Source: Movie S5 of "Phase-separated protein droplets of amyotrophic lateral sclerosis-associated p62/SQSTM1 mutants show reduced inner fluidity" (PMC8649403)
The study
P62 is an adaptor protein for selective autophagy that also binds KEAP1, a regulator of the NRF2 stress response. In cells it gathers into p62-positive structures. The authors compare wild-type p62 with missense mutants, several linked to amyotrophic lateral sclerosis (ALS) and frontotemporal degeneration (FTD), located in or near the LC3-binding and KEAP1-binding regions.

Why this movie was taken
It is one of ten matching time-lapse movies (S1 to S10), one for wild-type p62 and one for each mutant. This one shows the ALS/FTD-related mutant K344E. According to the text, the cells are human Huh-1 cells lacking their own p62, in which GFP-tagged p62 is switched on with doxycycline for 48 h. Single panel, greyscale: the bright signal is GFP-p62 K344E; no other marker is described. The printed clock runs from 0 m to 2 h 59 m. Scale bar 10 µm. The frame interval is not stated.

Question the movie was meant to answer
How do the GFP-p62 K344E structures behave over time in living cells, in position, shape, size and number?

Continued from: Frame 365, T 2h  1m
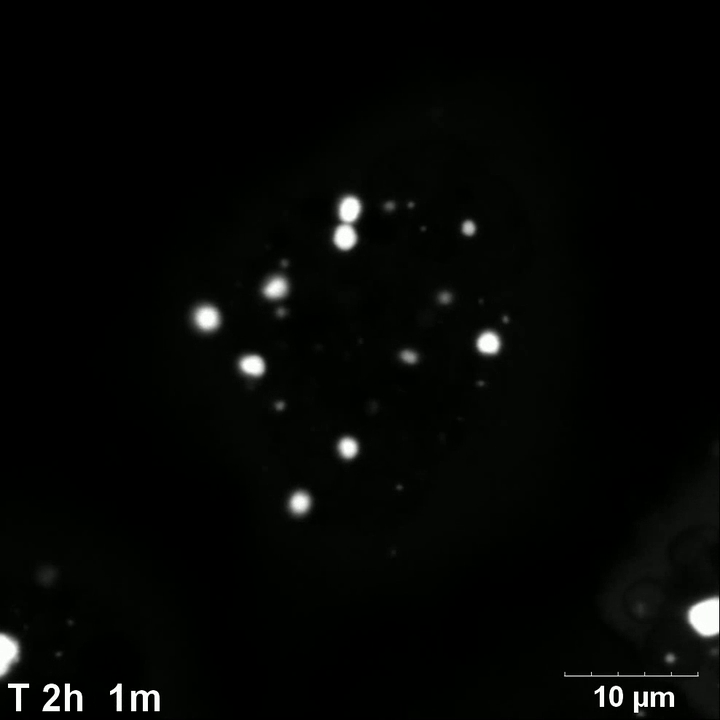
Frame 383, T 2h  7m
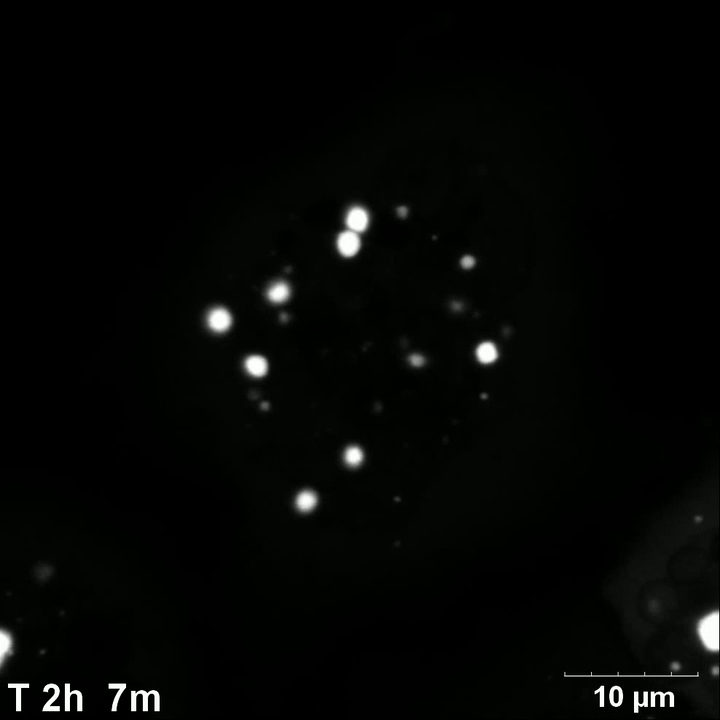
The smallest K344E assemblies may be coalescing while the large bodies stay separate. Beside the uppermost pair, two dim spots about 1.6 µm apart become one irregular, two-lobed spot by 2h 2m, then a compact, rounder one by 2h 7m. That sequence fits fusion followed by relaxation over a few minutes, resembling the probable satellite uptake earlier, though overlap or one spot leaving focus could look the same.

The small upper body on the opposite side from the left pair jumps about 2 µm between 2h 2m and 2h 3m, then largely stays there. The jump undoes an outward shift begun about two minutes earlier, bringing it back near where it had been, so it looks like a pull followed by elastic recoil or release. Its large neighbours barely move, which argues against bulk flow; its dimming suggests some movement in depth.

The uppermost pair closes slightly, from about 2.2 to 2.0 µm, as its axis tilts. Its persistent notch means contact at most, not completed fusion. The lower body of the left pair rounds up, consistent with relaxation or turning. All the large bodies persist.

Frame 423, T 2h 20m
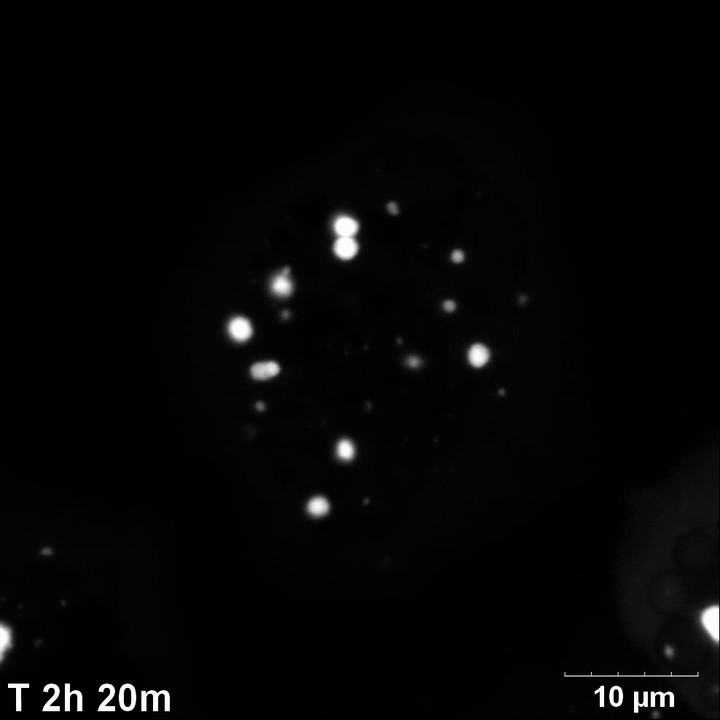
The lower K344E body of the left pair deforms strongly: compact and bright at 2h 18m, it shows a dim lobe beside its bright core from about 2h 19m, and by 2h 20m it is a dimmer, two-lobed rod about 2.3 µm long. The change is not one jump: over successive images across about a minute and a half, the bright part shrinks while the dimmer part comes to dominate, as if material drains from one to the other. Flow of the same p62 under a local cytoskeletal pull or squeeze would fit, and might be the start of a split. A partner rising from another depth and fusing is also possible, although no bright one is seen arriving. Its upper neighbour had stepped closer between 2h 9m and 2h 11m, from about 4.5 to 3.7 µm.

The uppermost pair tightens from about 2.0 to 1.7 µm by 2h 11m and 1.6 µm at the end, its closest yet. The upper body broadens across the shared axis, as expected for soft condensates pressed together, but the notch persists, so coalescence is not complete. Beside the next body, a tiny satellite moves in from about 1.9 to 1.1 µm and forms a lobe, so far only docking or overlap.

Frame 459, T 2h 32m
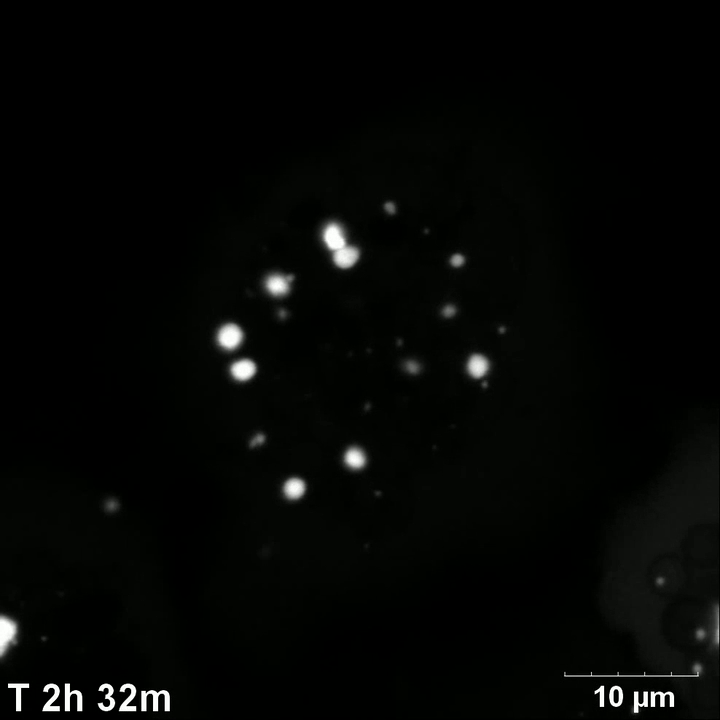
The stretched K344E body in the left pair draws itself back together, behaving like a deformable condensate. The two-lobed rod is a smooth oval about 2.4 µm long by 2h 22m and progressively shortens, fastest over the first several minutes, into a brighter, only slightly oval body. No daughter separates, so the possible split did not occur. Surface-tension relaxation through viscous material fits best, although turning, or fusion with a partner hidden in depth, could contribute. Its upper neighbour meanwhile comes nearer, from about 3.6 to 2.8 µm.

The uppermost pair instead pivots by roughly 30° while staying about 1.5 to 1.9 µm apart. Its upper member elongates toward its partner, which dims, suggesting a depth shift; the notch persists. The tiny satellite swings around its larger body without being absorbed, so even prolonged near-contact is not sufficient for visible uptake. All the large bodies in the central cell persist.

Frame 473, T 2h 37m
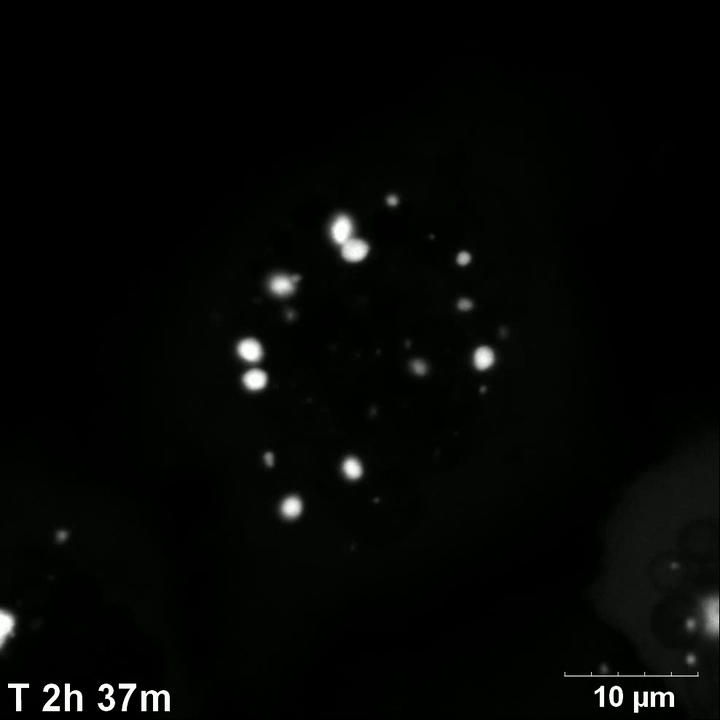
The K344E bodies of the left pair make a quick excursion and return, and still do not fuse. Their spacing holds near 2.7 µm, opens to about 3.4 µm around 2h 35m as the lower body shifts inward, then closes to 2.3 µm by 2h 36m and 2.2 µm at the end, the closest I have seen them. A gap remains, and both have moved inward, by about 1 to 2 µm. A brief local pull with elastic recoil, on top of slower displacement, would fit.

The dim two-lobed assembly below them tumbles and blurs at times, yet remains two-lobed rather than rounding up. That suggests docked small bodies, or stiffer material than the larger condensate that recently relaxed.

The uppermost pair stays near 1.9 µm with its notch, and the tiny satellite still sits unabsorbed beside its larger body. In an adjacent cell, one dim body, if the same throughout, reverses and travels almost 4 µm within a minute; motor-driven transport is possible there. All the large bodies persist.

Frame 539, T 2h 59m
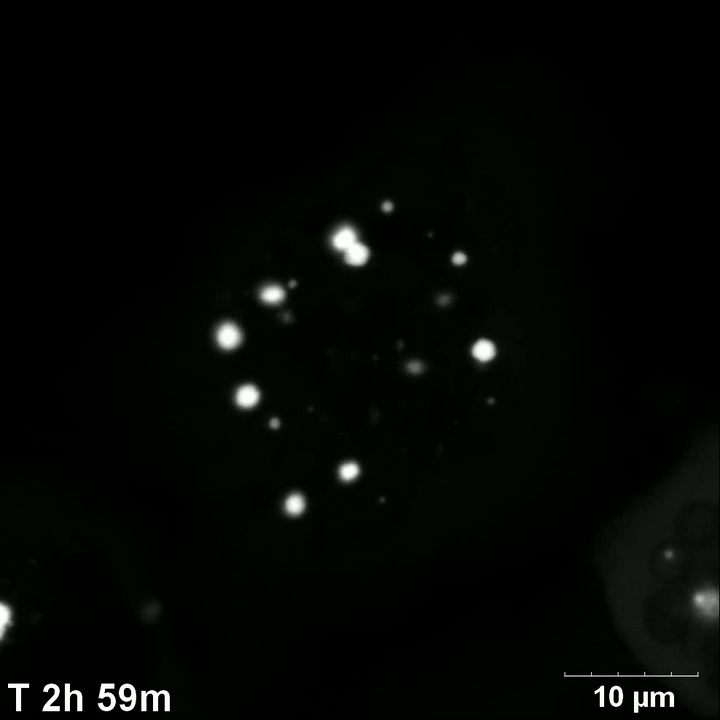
The K344E bodies of the left pair spring apart without merging, so even their closest approach did not commit them to fusion. Their spacing widens from about 2.2 to 3.3 µm by 2h 40m and 4.3 µm by 2h 44m, then more slowly to 4.7 µm. The upper body has an oblique tail at 2h 40m and is rounder by 2h 44m, fitting a local pull followed by relaxation, though fast motion could smear one frame.

The dim two-lobed assembly becomes one compact spot by 2h 40m and stays single, so I was probably wrong to suggest stiffer material; slow coalescence now fits better, although turning could hide a lobe. The tiny satellite shrinks to a bump on its larger body from about 2h 49m, as if being taken in, but in the last minute a separate spot lies nearly 2 µm away. If it is the same particle, the association was reversible; it could instead be another spot coming into focus.

The uppermost pair varies between about 1.5 and 2.2 µm and keeps its notch. All eight large bodies persist at the end: over three hours, K344E forms mobile, deformable condensates whose large members do not coalesce here, with no visible clearance. Large bodies do fuse repeatedly in the matching wild-type movie, but so few cells cannot tie the difference to the mutation.

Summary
In these Huh-1 cells, K344E is the only p62, and it gathers into rounded bodies. Other work shows that p62 forms such condensates by polymerising and binding ubiquitinated proteins, and that LC3 binding links them to autophagosomes; K344E still bound LC3B and KEAP1 normally (PMC5062946). The central cell holds eight large bodies at 0 m, and all eight remain at 2 h 59 m.

The bodies move separately, often in steps of about 2 µm (14–16 m, 1h 33m), probably through local cytoskeletal pulling or release from confinement. Encounters are mostly reversible: the lowest pair closes to 2.0 µm at 1 h, then springs apart. A small body changes partners at 32–35 m and is absorbed by about 46 m. One large body stretches into a rod by 2h 20m and recoils by 2h 32m. The uppermost pair narrows from about 3 to 1.5–2 µm but keeps its notch. This behaviour fits deformable, viscous or gel-like condensates whose large members rarely coalesce.

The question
The movie answers this for one cell. Position changes clearly, through stepwise and independent movements. Shape is mostly round, with reversible elongation best seen from 2h 19m to 2h 32m. The number of large bodies stays at eight (compare 0 m and 2 h 59 m), whereas smaller ones fuse (37–46 m, probably also 2h 2m–2h 7m) or drift in and out of focus, so their count is uncertain. The lowest body grows by uptake, its total signal rising by about half at 35–37 m and staying up; elsewhere, saturated display and movement in depth prevent firm size measurements. Clearance was not visible, although turnover balanced by new synthesis could be missed.

The matching wild-type movie (S1) differs: its large bodies fuse repeatedly, one cell falling from about ten bodies to three or four while its largest grows roughly fourfold in area. With so few cells, expression level or crowding could explain this. The direction does match the published conclusion that such mutants share reduced inner fluidity (PMC11864674). In the bleaching movies, the bleached spot stayed visible for about 7–8 minutes in one K344E body (S15), against about 4–5 in one wild-type body (S11).

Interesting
1. Small bodies appear to fuse within minutes, yet the uppermost large pair stays notched throughout, near contact from about 1h 54m and pressed together from about 2h 11m. Large bodies may resist fusion through low fluidity, an intervening membrane or a difference in depth; the flattening of the upper body favours true contact. Confidence is moderate that they remain separate, low about the cause. Fast z-stacks, FRAP and electron microscopy of marked pairs could decide.

2. Single large bodies jump while their neighbours barely move (1h 31m–1h 33m), and some recoil (1h 43m–1h 46m, and a smaller body at 2h 1m–2h 3m). Filaments or membranes may tether or cage them. Confidence is high for the motion, low for the mechanism. Imaging microtubules, actin and ER, with acute depolymerisation of each filament, would test this.

3. In the neighbouring cell, one or two p62 spots lie within a round compartment at most times from 0 m to 2h 59m, though they may not be the same spots. The compartment has a dark rim and an interior that keeps some diffuse p62. It could be cytoplasm enclosed by membrane, or a vacuole or lipid droplet with spots above or below it. Confidence is low. LAMP1, ER and lipid-droplet markers with z-stacks, plus a pH-sensitive p62 tag, would distinguish these.

